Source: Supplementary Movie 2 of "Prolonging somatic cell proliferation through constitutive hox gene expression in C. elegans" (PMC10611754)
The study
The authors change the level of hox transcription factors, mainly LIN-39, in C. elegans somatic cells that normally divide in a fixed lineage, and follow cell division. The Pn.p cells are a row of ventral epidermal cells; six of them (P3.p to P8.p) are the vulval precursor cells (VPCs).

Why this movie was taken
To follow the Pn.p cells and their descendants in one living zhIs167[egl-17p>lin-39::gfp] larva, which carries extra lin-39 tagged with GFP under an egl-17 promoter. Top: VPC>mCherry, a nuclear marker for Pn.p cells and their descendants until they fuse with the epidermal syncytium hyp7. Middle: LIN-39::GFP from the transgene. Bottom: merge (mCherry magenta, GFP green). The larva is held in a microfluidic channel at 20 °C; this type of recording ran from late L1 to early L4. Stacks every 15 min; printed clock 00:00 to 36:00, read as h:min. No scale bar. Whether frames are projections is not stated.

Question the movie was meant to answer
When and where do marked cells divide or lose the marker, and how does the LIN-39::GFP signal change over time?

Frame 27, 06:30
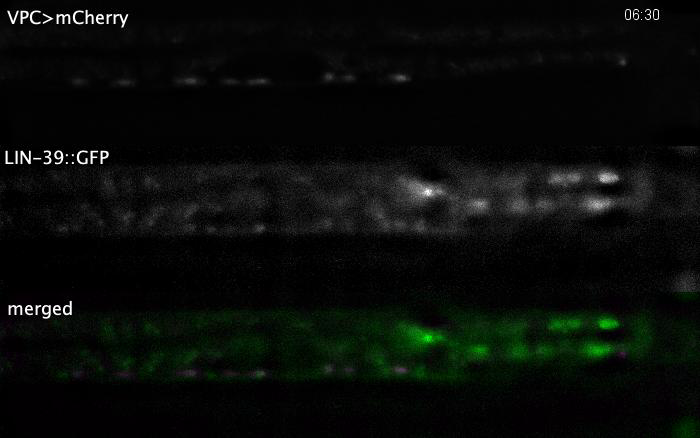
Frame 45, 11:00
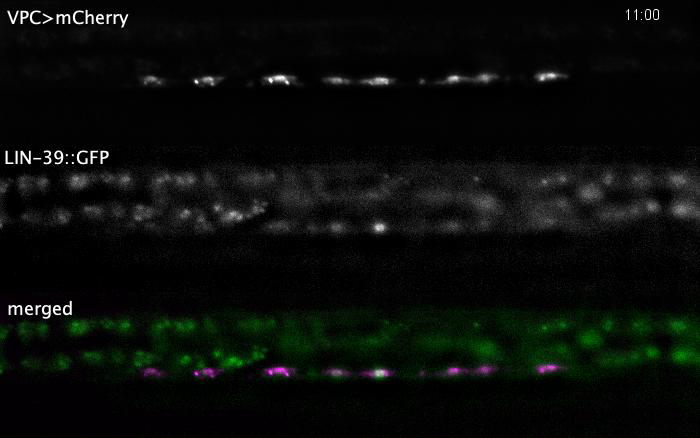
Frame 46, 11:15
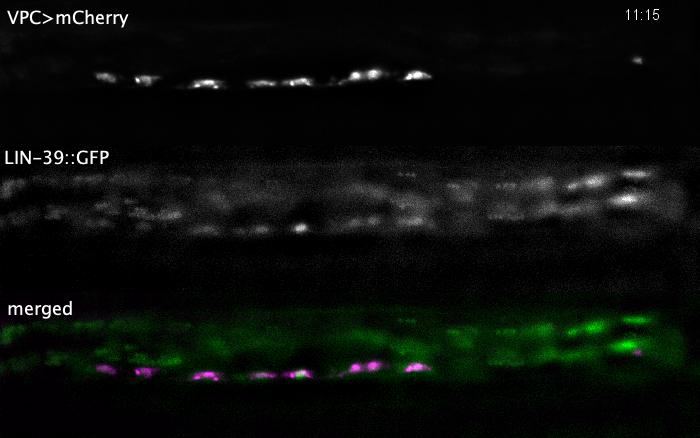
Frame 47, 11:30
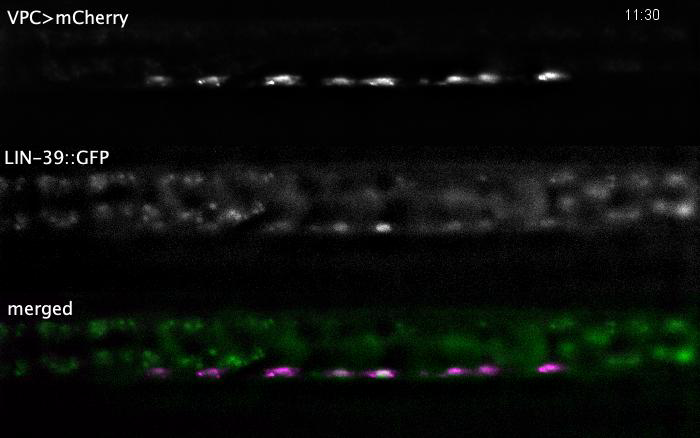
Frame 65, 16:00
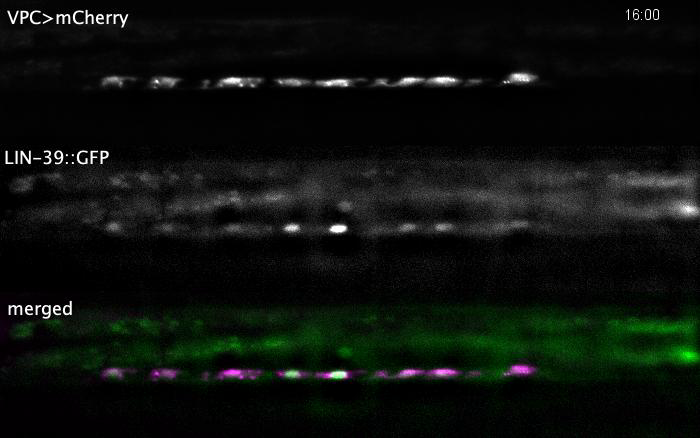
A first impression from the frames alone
A third lineage reading fits: P5.p and P7.p duplicated on either side of a single P6.p. Seen: when the row first becomes readable (06:00 to 06:30), the third-fourth gap is nearly as short as the fourth-fifth gap, so cells three to five form a tight trio rather than an obvious fourth-fifth pair. By 15:15 the third-fourth gap has widened by about three quarters, at least as much as the fourth-fifth gap; the seventh-eighth gap also widens strongly. Faster spreading is therefore not specific to the pairs favoured in the notes. Inference: the row could be P3.p, P4.p, two P5.p daughters, P6.p, two P7.p daughters and P8.p. This gives eight cells, makes the brightest LIN-39::GFP cell an undivided P6.p, and would mean each duplicated neighbour gives one vulval cell and one that fuses. The earlier notes considered only P6.p plus P7.p duplication, or P2.p to P9.p.

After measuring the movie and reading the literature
Which vulval precursors duplicated? Spacing cannot say
In one worm, eight marked skin-cell nuclei sit unevenly and spread unevenly, but spacing does not show which are sisters; the authors mark only one of the two duplicated pairs proposed here, and the worm may lie the other way round from their published labels.

Excess LIN-39 makes vulval precursors divide early. Which of eight marked nuclei in this larva are sisters? The test that would decide, seeing the births, cannot be run: 0 are visible, because the marker is unreadable before about 03:00.

Pixels. The trio is real: at 06:00-06:30 gaps 3-4 and 4-5 are 40 and 28 px, flanked by 66-69 px. By about 15:15, 5 of 7 gaps have outgrown the row (37%). Gap 3-4 widened 61% and 4-5 68%, so spreading is not specific to one pair, but 3-4 does not lead in proportion. Early on 4-5 opens 39% while 3-4 stays flat. Later-born sisters in the same movie lie at 5-7.5% of row length. Only 6-7 (6.1%) falls inside that range; 4-5 (8.1%) is just above; 3-4 and 1-2 (about 14%) are far outside. Spacing leans to 4-5 and 6-7, but cells migrate, and unequal mCherry in 4 and 5 speaks against them as sisters.

Fates. Cell 5 is brightest. Descendants of 3 of 8 cells (4, 5, 6) keep the marker, as for normal induction.

Paper. Supplementary Fig. S3A names this larva's cells: single P3.p-P6.p, duplicated P7.p and P8.p. The panel is the movie mirrored (0.99 against -0.16). Translated, their P7.p pair is cells 3-4, the reader's "P5.p"; their P8.p pair is 1-2. Cells 6-7, duplicated for the reader, are their P5.p and P4.p. They agree that cell 5 is one P6.p and that pair 3-4 gives one vulval and one uninduced cell. So 1 of the reader's 2 pairs is in print under another name and the other is contradicted. Fig. 2 and Fig. S2 add counts, not this larva.

Orientation. In movie 3 a saturated two-bulbed pharynx appears on the right in 13 of 13 frames that contain it, as expected from the myo-2::mCherry co-injection marker. In 31 of 31 early frames here nothing saturates, and the right end tapers. The head is probably left, so S3A's names may run tail to head. Against: the taper is faint, the gut-end distance is no different from movie 3's head side, and the direct-versus-mirror test for S3B was spoiled by extra peaks. This rests on one larva per movie; raw DIC would settle it.

Verdict. Geometry partly confirmed. P5.p plus P7.p duplication is possible, not favoured (about 20%). The general result, one duplicated neighbour with a vulval and a non-vulval daughter, is already in the source paper. New, and unproven, are the gap kinetics and the label direction.

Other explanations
R1. Sisters 4-5 and 6-7 (P6.p and P7.p if head left), about 30%. For: the two shortest gaps, with the largest fold widening; 4-5 narrows going back in time; cells 4 and 5 are the two brightest in GFP at frames 60-64 (206 and 227, next 119; 227 near display ceiling). Against: 4-5 is slightly wider than the fresh-sister range (8.1% v 5-7.5%); mCherry differs 1.6-1.9 fold; cell 4's GFP may only reflect nearness to the anchor cell; authors mark cell 5 as undivided.
R2. The authors' annotation (Supp. Fig. S3A): pairs 3-4 (P7.p) and 1-2 (P8.p), with 5 = P6.p, 6 = P5.p, 7 = P4.p, 8 = P3.p; about 25%. For: they had z-stacks and DIC. Against: both gaps (about 41 px) exceed sister spacing, and the names need the tail-like right end to be the head.
R3. Unfused P2.p or P9.p instead of, or with, duplication, about 25%. For: LIN-39 opposes fusion (established knowledge); a faint ninth nucleus at far left in frames 19 and 25 is not found by frames 27-28. Against: early duplication is common in this strain (80% of 22 animals by the paper).
R4. Growth and posture alone. Rejected as the whole cause: gaps range x1.08-1.87 with the row at x1.37. Cell migration without sisterhood can still explain the unequal widening.

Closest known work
PMC10611754 (opened; source) is nearest: same larva, single P6.p, a duplicated proximal neighbour giving one induced and one uninduced cell, two duplications in all. Differs in which second pair is duplicated and in left-right naming. Left as new: the gap measurements and the orientation conflict only.
PMC11304605 (passages opened): heterochronic timing of larval divisions; the passages read concern seam cells.
PMC6316802, PMC519001, PMC4528312, PMC1852333 (search abstracts only): background on VPC patterning, induction, division or quiescence.
Five searches showed no paper using Pn.p gap kinetics to assign sisters; only openings were returned, so this is weak evidence of absence.

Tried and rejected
- Seeing the early births: unreadable before about frame 13; 0 seen.
- mCherry amount and nuclear width as a sister test: no clear verdict. Pairs in every reading differ (1-2 about 1.3 fold, 6-7 about 1.3-1.6, 4-5 1.5-1.9, 3-4 1.7-2); widths uninformative.
- Movie 3 as positive control for L2 sister spacing: rejected; no clear L2 pair for its brightest cell. Pn.px sisters in the main movie used instead.
- Orientation, against or neutral: distance from brightest cell to right gut end is about 390 px here and about 386 px to the pharynx in movie 3, so it does not favour a tail (estimated; no trusted scale). The taper (45-62 px down to 11-25 px over 175 px, frames 1, 3, 9, 15) is faint, uneven in frame 3, and channel walls could contribute. Threshold widths in movie 3 also fluctuate.
- Automated direct-v-mirror test of S3B: failed as run. It gave r 0.67, 0.32, 0.23 direct and -0.74, -0.80, 0.44 mirrored at frames 31-33, with small extra peaks (near x 285-297) counted as cells. Using the five main nuclei of frame 32 by hand gives about 0.98 direct, -0.64 mirrored; treat "S3B not mirrored" as likely, also from the cluster at right in both.

